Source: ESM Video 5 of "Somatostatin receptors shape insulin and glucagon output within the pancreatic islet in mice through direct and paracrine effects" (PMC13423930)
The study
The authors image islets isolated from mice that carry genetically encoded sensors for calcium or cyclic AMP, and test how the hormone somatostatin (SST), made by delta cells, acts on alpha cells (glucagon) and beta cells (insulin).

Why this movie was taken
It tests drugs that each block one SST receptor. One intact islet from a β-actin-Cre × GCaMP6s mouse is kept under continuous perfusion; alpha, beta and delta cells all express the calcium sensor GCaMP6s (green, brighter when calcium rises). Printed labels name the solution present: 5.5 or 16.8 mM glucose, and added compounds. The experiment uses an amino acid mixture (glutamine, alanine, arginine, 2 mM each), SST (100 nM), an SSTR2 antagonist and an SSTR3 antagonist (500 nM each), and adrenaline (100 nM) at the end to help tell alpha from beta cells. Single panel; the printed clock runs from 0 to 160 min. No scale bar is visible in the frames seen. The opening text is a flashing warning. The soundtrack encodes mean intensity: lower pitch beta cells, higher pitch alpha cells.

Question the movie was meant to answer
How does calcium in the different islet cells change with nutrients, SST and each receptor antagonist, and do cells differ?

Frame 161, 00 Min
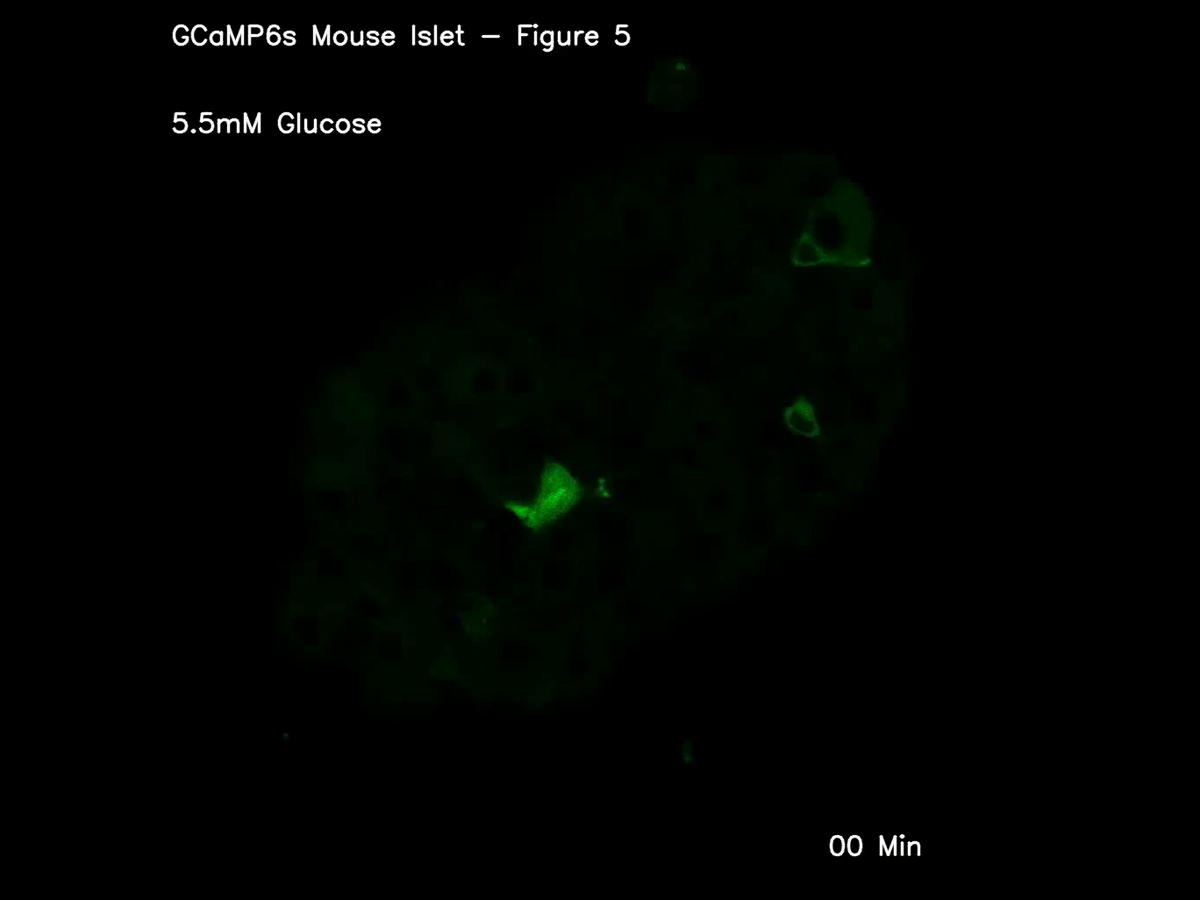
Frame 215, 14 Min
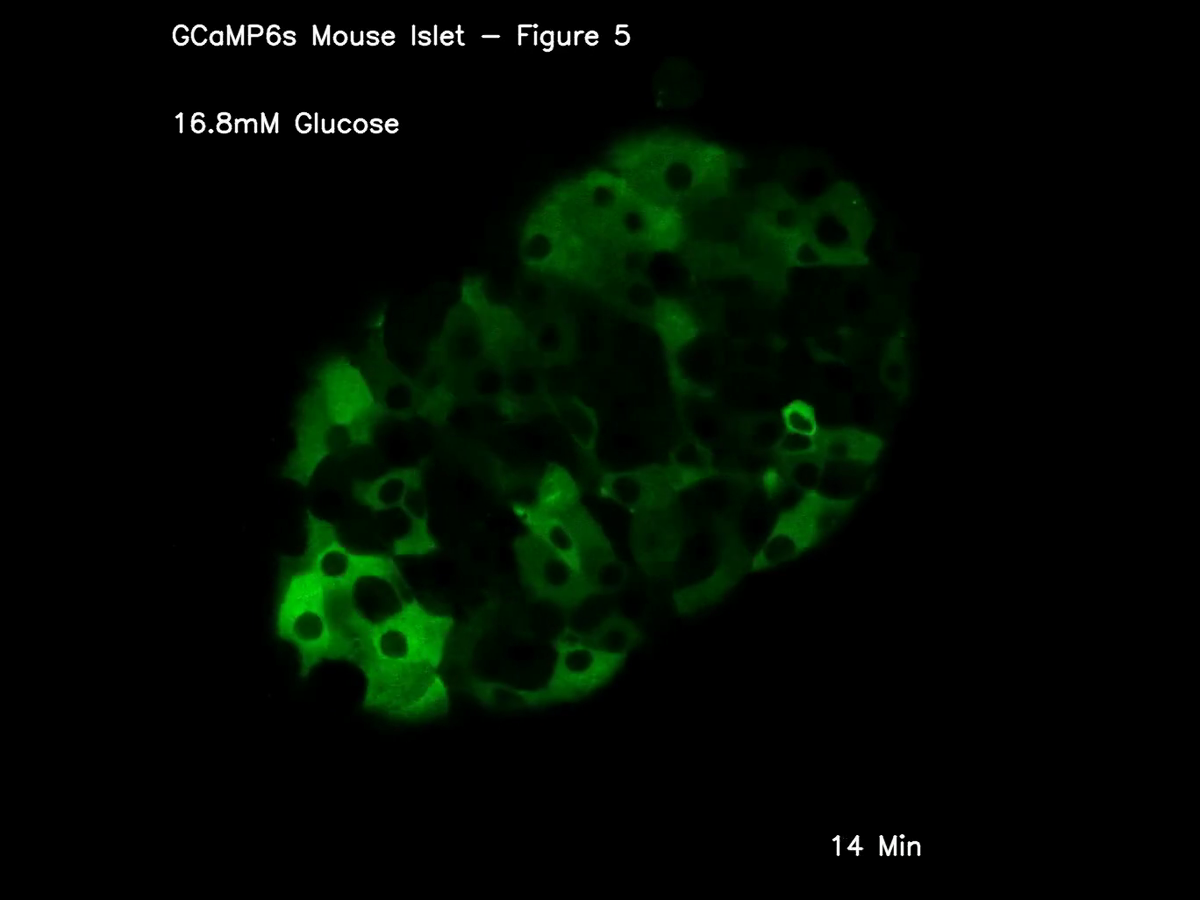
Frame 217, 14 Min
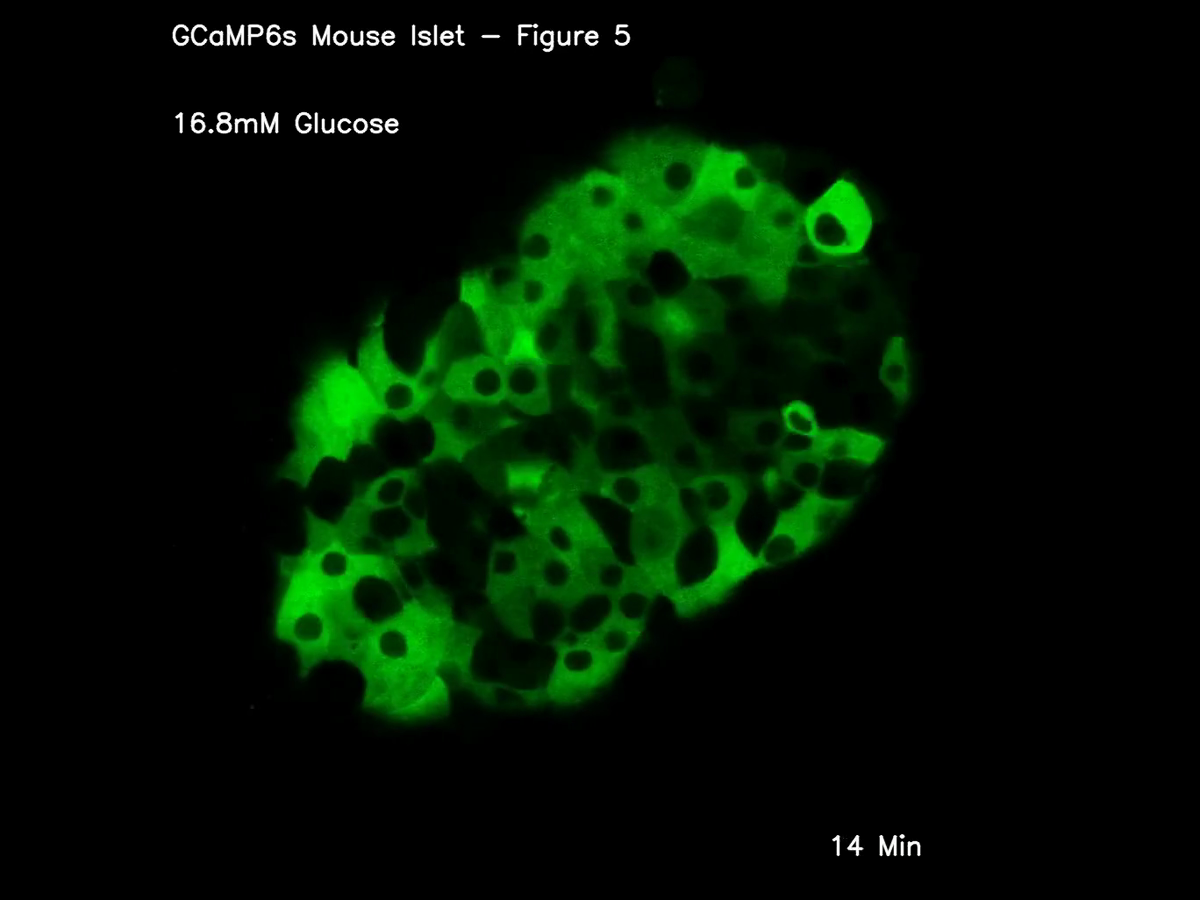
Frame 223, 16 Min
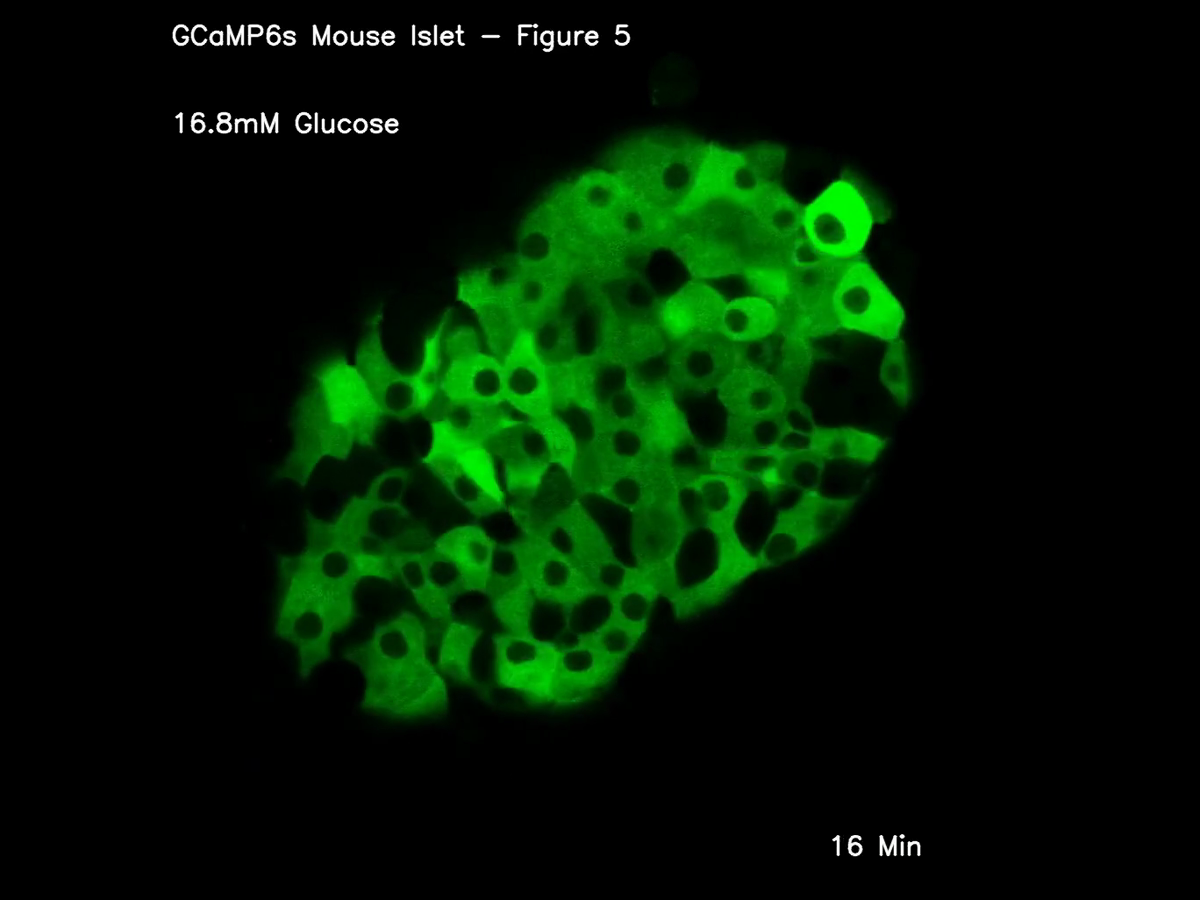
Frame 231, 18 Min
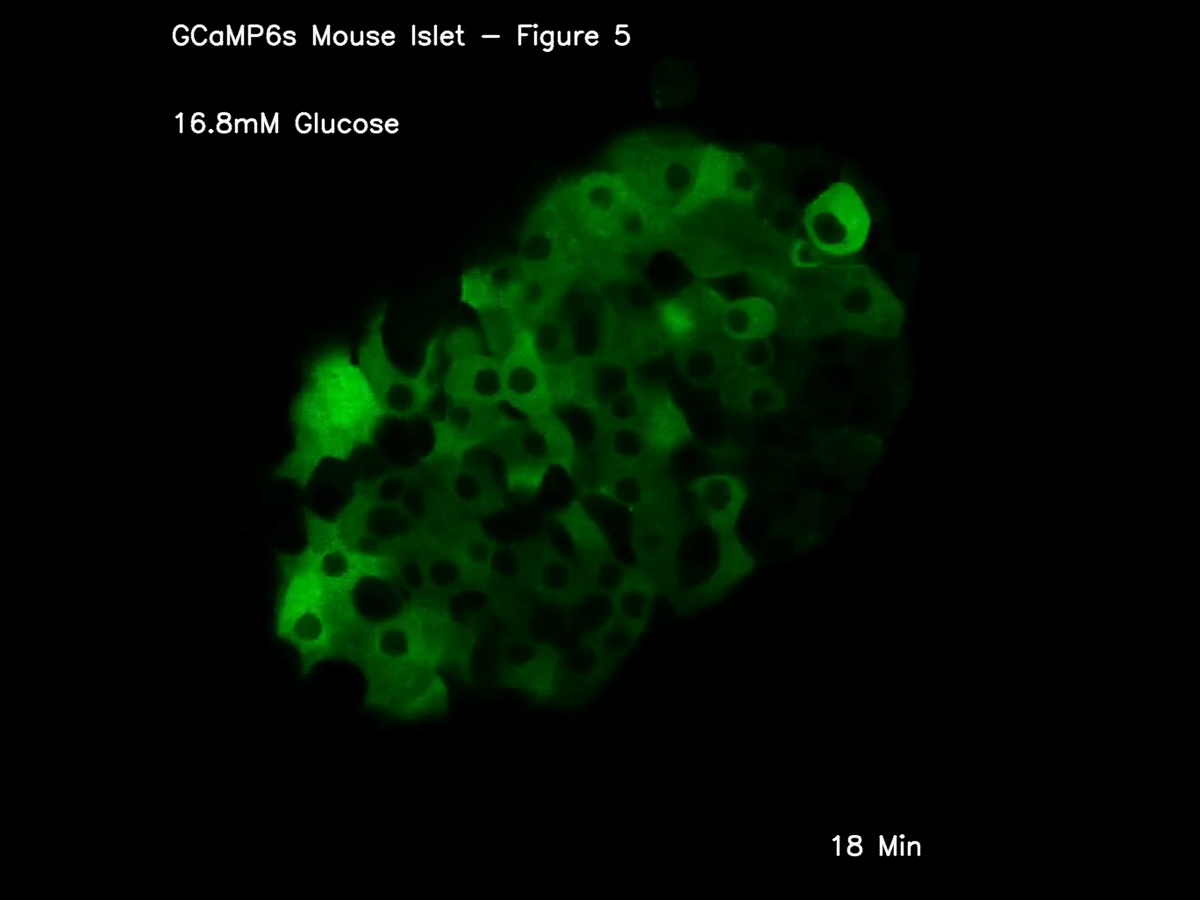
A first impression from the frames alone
Delta-like cells fire together just before the beta cells respond to glucose. Seen: cells with thin processes flicker singly at 5.5 mM. At 11 min several are lit in one frame, including one with a long beaded process. At 13 min almost all light together while most beta tissue is near rest, and beta groups follow by 14 min. Known: delta cells can be active below the beta-cell threshold and can couple electrically to beta cells. Inference: delta-like cells may have a lower glucose threshold and put a somatostatin brake in place before insulin release begins. The 11 min cluster comes before the printed switch, so it may be chance or early solution arrival.

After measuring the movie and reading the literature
Thin islet cells light up before most others
In one mouse islet, thin branching cells that look like somatostatin-making delta cells flickered separately at low glucose, then all ten groups measured were lit in one frame after glucose was raised, about 30-60 seconds before most of the surrounding tissue but not before its first patches; a second islet and separated cells did not show a clear repeat.

The tests that would settle this cannot be run here: no somatostatin stain, no perfusion tracer, no gap-junction blocker, and only one image every 30 s. The two informative companion movies show no clear repeat.

Delta cells restrain both insulin and glucagon release, so whether they start before beta cells matters. The sensor is in every islet cell, but the authors scored alpha and beta cells only.

At 5.5 mM glucose at least 90% of the islet area stays still, while 12 narrow or process-bearing regions flash separately. The 11-minute cluster is 4 of 10 merged units, no more than several earlier frames, and shuffled traces reproduce the highest pre-switch count easily (p=0.80). It is no sign of early glucose.

The 13-minute event is different. Of regions chosen only from earlier frames, 10 of 10 units are lit at frame 213 and none at 211; none of 20,000 shuffles matched it. They lie on both sides of the islet. Only 8-17% of responding tissue has started; most follows one or two samples later. So the event precedes most tissue.

It does not demonstrably precede the first beta cells. Patches along the bottom and right edges share the frame, mean background has doubled, and the surroundings of most lit objects are already beginning to rise. Eleven of 22 lit objects were silent before, of which at least three look like beta patches. The remaining eight or fewer hint at recruitment without visible beta neighbours, but cells above and below the plane are unseen.

In the second intact islet 7 of 8 similar regions exceed a low threshold at the first rise against 38% of tissue, falling to 4 of 8 against 27% at a stricter one; there is no separate volley. In dissociated cells, six spontaneously active spots do not lead, which counts against an intrinsic lead. Video 1 repeats the Video 2 islet.

The pattern is largely expected. The discussion says about half of delta cells fire below the beta threshold and the rest wait for beta neighbours. Arrojo e Drigo and colleagues reported uncoordinated delta spiking that glucose synchronises (PMC6697679). What is left as new is the timing against other tissue in one islet. The paper's reference 7, which I could not find, may already cover it.

Seen: separate flicker, then all ten units lit together before most tissue. Inferred: delta identity. Untested: cause, somatostatin release and any brake; tissue signal rose about sevenfold within a minute of frame 213. I judge the event real in this islet, modest, unreplicated and mostly ordinary.

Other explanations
(a) Beta-driven recruitment through gap junctions, delta-like cells only appearing first: 30%. For: beta patches share frame 213, rings are beginning to rise, dissociated pre-active cells do not lead, and the paper says coupled delta cells wait for beta neighbours. Against: most in-plane tissue is still low; out-of-plane cells are unseen.
(b) Coincidence of independent flicker: <1% for frame 213; sufficient for frame 205.
(c) Solution-arrival front: about 3%. Lit cells lie on both sides, interleaved with dim tissue; no tracer was used.
(d) Brighter sensor or faster signal in thin cells: 5-10%, contributory. Scaling to own maximum keeps the order in 10 of 12 ROIs.
(e) Spliced or blended frame: about 2%. Labels overlap at frame 209, but 7 of 12 ROIs are brighter at 213 than at 215, which a faint copy of 215 would not give.
(f) Cells are not delta cells: possible, not testable here.

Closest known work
Nearest opened: PMC6697679 (passages). In vivo SST-GCaMP3 delta cells spike uncoordinated at about 5.5 mM, glucose synchronises them, filopodia show calcium spikes. Same: separate then together, elongated cells. Left as new: timing against surrounding tissue in the same islet, in n=1 islet. PMC13423930 (source, opened): states sub-threshold firing and later synchrony, citing ref. 7, which I did not find and which may already contain the onset order. PMC5767697 (passages): beta cells drive delta cells through gap junctions; notes some delta cells are active at low glucose; the opposite order. PMC9007585 (passages): zebrafish coupling and innervation; order not found. PMC12544172 (passages): beta glucose sensitivity independent of delta cells in chimeric islets. Other hits seen as abstracts only.

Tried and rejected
Frame 205 cluster as a meaningful event: rejected, p=0.80. Later repeats: counts of ROIs brighter than their ring peak at 10 at frames 213 and 215, next 7 at 175 before the switch; surrounding glow limits later counts, and none was seen by eye at later oscillations. Dissociated cells as proof of an intrinsic lead: came out against. Adrenaline identity: not decisive because ROIs overlap neighbours. '0 of 1,247 blocks' as independent evidence: withdrawn as circular. Tests needed but impossible here: somatostatin stain, perfusion tracer, gap-junction blocker, imaging faster than 30 s (even frames unavailable), out-of-plane imaging.

